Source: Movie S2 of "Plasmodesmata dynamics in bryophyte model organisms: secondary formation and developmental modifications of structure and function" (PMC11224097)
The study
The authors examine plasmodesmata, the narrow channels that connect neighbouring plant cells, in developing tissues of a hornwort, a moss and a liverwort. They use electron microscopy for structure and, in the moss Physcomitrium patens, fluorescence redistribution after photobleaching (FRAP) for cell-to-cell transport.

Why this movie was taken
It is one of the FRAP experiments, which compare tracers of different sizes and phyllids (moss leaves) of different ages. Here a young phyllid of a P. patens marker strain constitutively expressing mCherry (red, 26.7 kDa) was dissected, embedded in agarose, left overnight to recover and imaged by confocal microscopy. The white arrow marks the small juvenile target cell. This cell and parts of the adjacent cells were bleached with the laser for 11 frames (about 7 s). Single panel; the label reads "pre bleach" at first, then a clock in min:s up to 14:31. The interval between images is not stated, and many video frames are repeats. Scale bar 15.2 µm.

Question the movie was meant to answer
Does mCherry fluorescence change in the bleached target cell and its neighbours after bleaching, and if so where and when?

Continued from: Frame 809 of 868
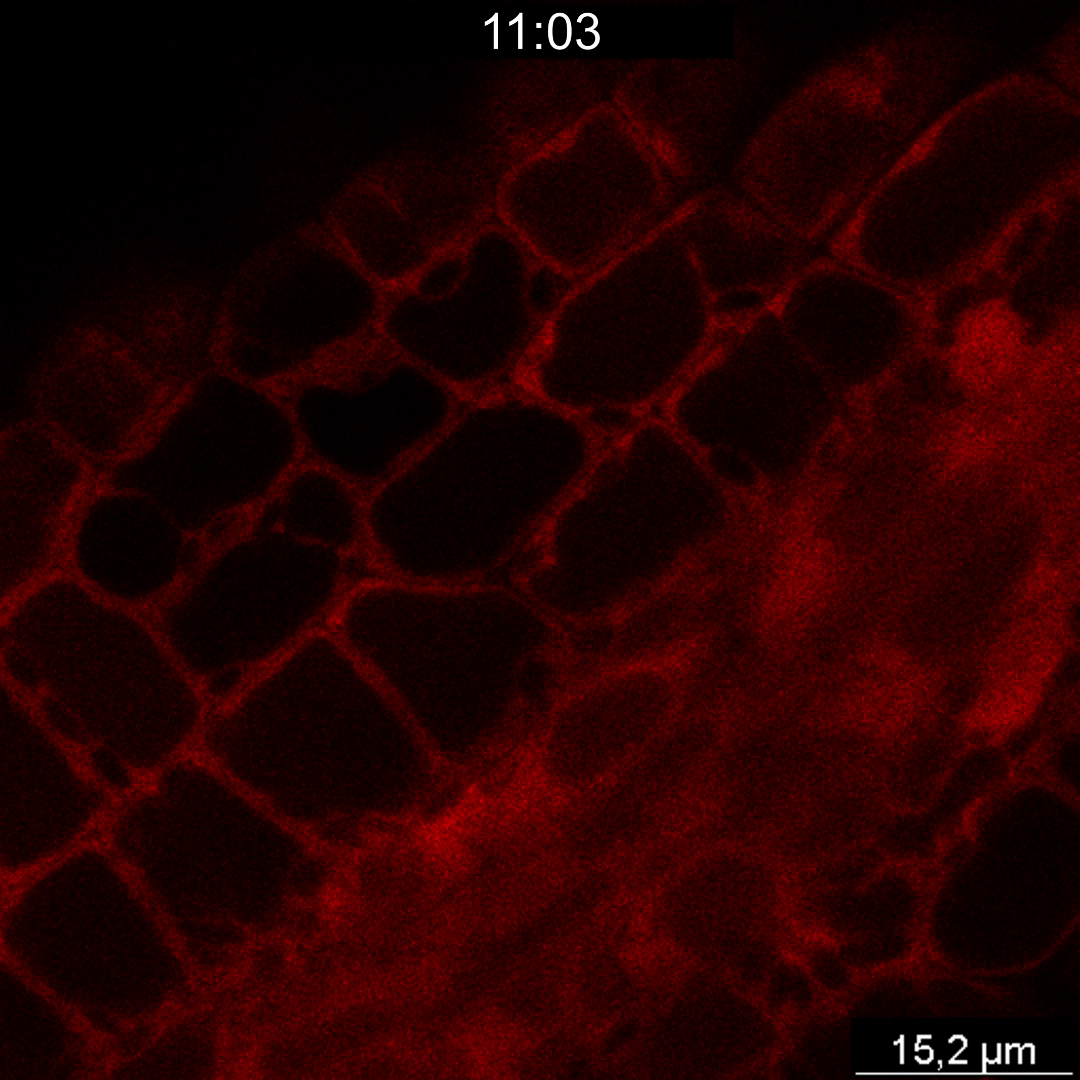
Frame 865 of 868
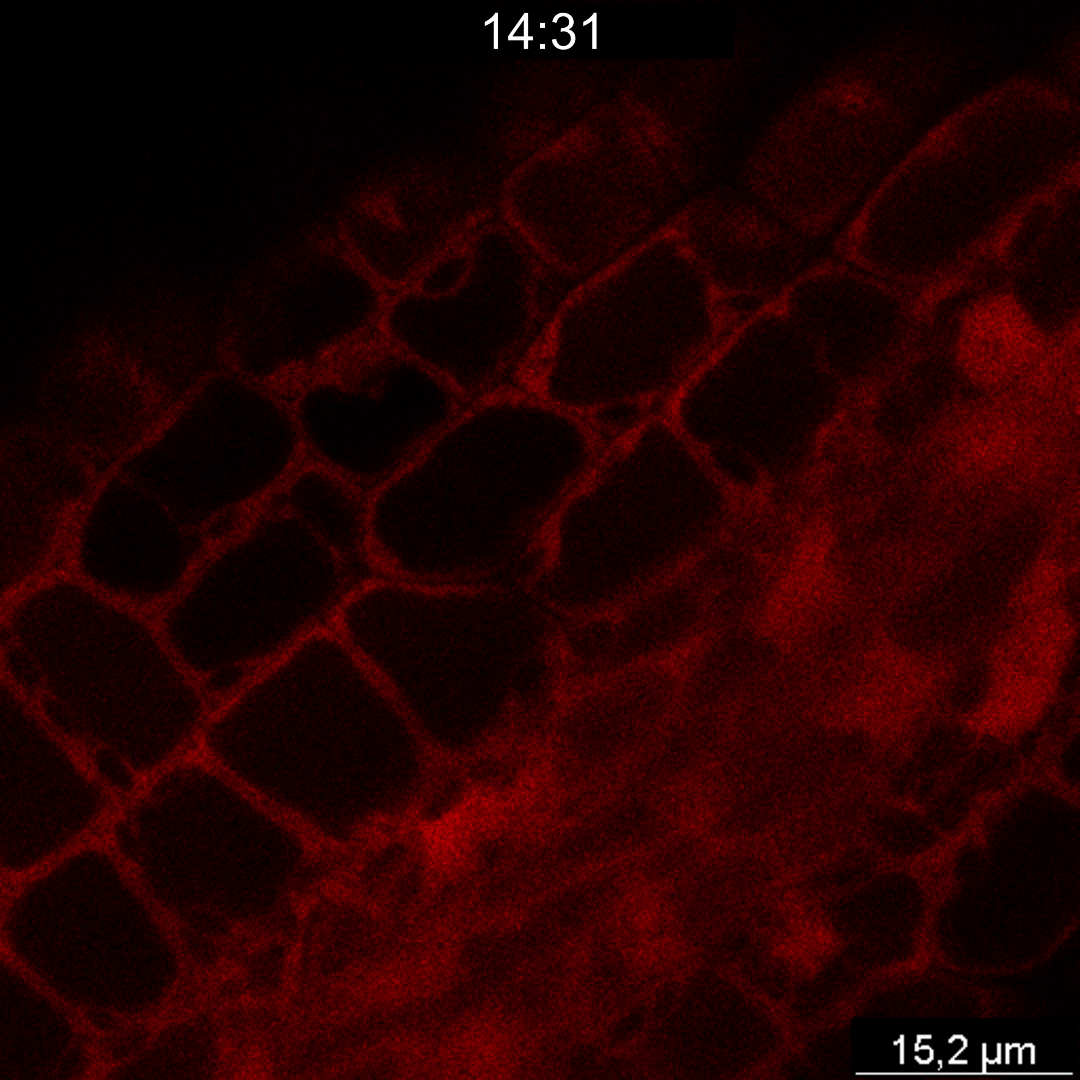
The target cell ends the movie with its mCherry recovery clear but incomplete. At 14:31 its cytoplasmic band is brighter and better defined and pushes further into the vacuole, giving it a heart shape, so much of the band is almost certainly the target's own cytoplasm. That deeper notch shows cytoplasm or an organelle moving and gathers signal locally, but a separate layer still lines the target's inner wall as well. The inner neighbour's layer has returned to about three quarters of its former brightness, and the dimmed neighbours' rims are now only modestly weaker than those of cells farther in. This fits slow levelling through plasmodesmata over minutes, with a small part from new synthesis still possible.

The edge cell outside the target has lost its distinct probable chloroplast, and its outer border has blurred into a broader haze, stronger than before. It has therefore probably recovered some mCherry too, though focus hides how much. Other edge cells blur and the tissue has shifted by about 0.4 µm, which again suggests drift. The rounded compartment under the target has narrowed, and the fold between one neighbour's vacuole lobes has straightened, so the lobe is no longer round. In the unbleached inner tissue, two dark compartments now join, probably as lobes of one vacuole.

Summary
Each phyllid cell holds free mCherry in a thin layer of cytosol around a large vacuole. Mixing within a cell is fast, whereas passage to the next cell must go through plasmodesmata, which have been imaged crossing walls between phyllid cells of this moss (PMC13197227). Before bleaching, the target and its neighbours were similarly bright. At 00:00 the target and the edge cell outside it were nearly black. The other adjoining cells were dim around most of their outlines, probably because mCherry circulated through the laser.

Two phases of recovery followed. Within about a second, the partly bleached neighbours brightened along the walls they share with the target, as expected of mixing inside each cell. The target lagged. By about 0:48 to 1:23 a faint layer of its own cytosol appeared on its side of the inner wall, and the gaps between the ovals at its outer edge began to fill. Both gains continued to build over minutes, while the neighbours' rims also strengthened and the steps to brighter cells slowly shrank. This order fits mCherry entering from less bleached cells and relayed through the dimmed neighbours. Maturation or dark-state recovery fits less well: in yeast, maturation after bleaching restored only about 5% of mCherry, with a time constant near 17 min (PMC5802385), and mCherry's measured dark state recovers in about a millisecond (PMC13034455). Moss cells may differ. Chloroplasts, cytoplasmic strands and vacuoles rearranged throughout, with slight focal drift.

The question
Yes. Fluorescence drops sharply in the target, the edge cell outside it and, less strongly, the other neighbours (frame 87). The neighbours regain some within 1 to 5 s (frame 123). The target's gain is first detectable by about 1:23 (frame 241) and grows through 3:33 (frame 449), 5:48 (frame 571) and 10:18 (frame 779) to 14:31 (frame 865). On the wall with the large inner neighbour, the target's own layer goes from under 10% of its pre-bleach brightness to about 25% at 3:33, a third near 6 min and roughly 40 to 45% by 11 min. The neighbour's layer goes from about a quarter to three quarters by 14:31. The outer band recovers further, but edge-cell cytosol and thickening contribute to it. The edge cell outside the target also recovers, with a border traceable from about 1:48 to 3:33 and stronger by 11:03, though blur hides how much. Loss from donor cells cannot be established because edge cells drift out of focus. The percentages come from one display-scaled wall and are approximate. The movie supports movement between cells but does not show the plasmodesmata themselves.

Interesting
The target's vacuole region stays darkest at 14:31 although its cytosol has partly recovered. In its large inner neighbour, the rim roughly tripled from its lowest level while the vacuole haze rose only about a quarter. Out-of-focus cytosol should have risen with the rim, so some mCherry may normally sit in the vacuole and be replaced slowly. My confidence is high in the difference and moderate in this cause. A vacuole-membrane marker and image stacks would test it.

The ovals at the target's outer edge kept a glow after the bleach, although other probable chloroplasts stayed darker and detection at 590 to 630 nm lies mostly below chlorophyll emission. They may be organelles with other autofluorescence or protected mCherry. My confidence is low. Emission spectra and an unlabelled strain bleached the same way would tell.

Cytoplasmic folds detach and rejoin, and the target's vacuole becomes heart-shaped. Vacuoles and chloroplasts may be moving normally or responding to laser light. I am fairly sure some movement is real, but unsure of its trigger. Unbleached controls, lower laser doses and actin inhibitors could test this.

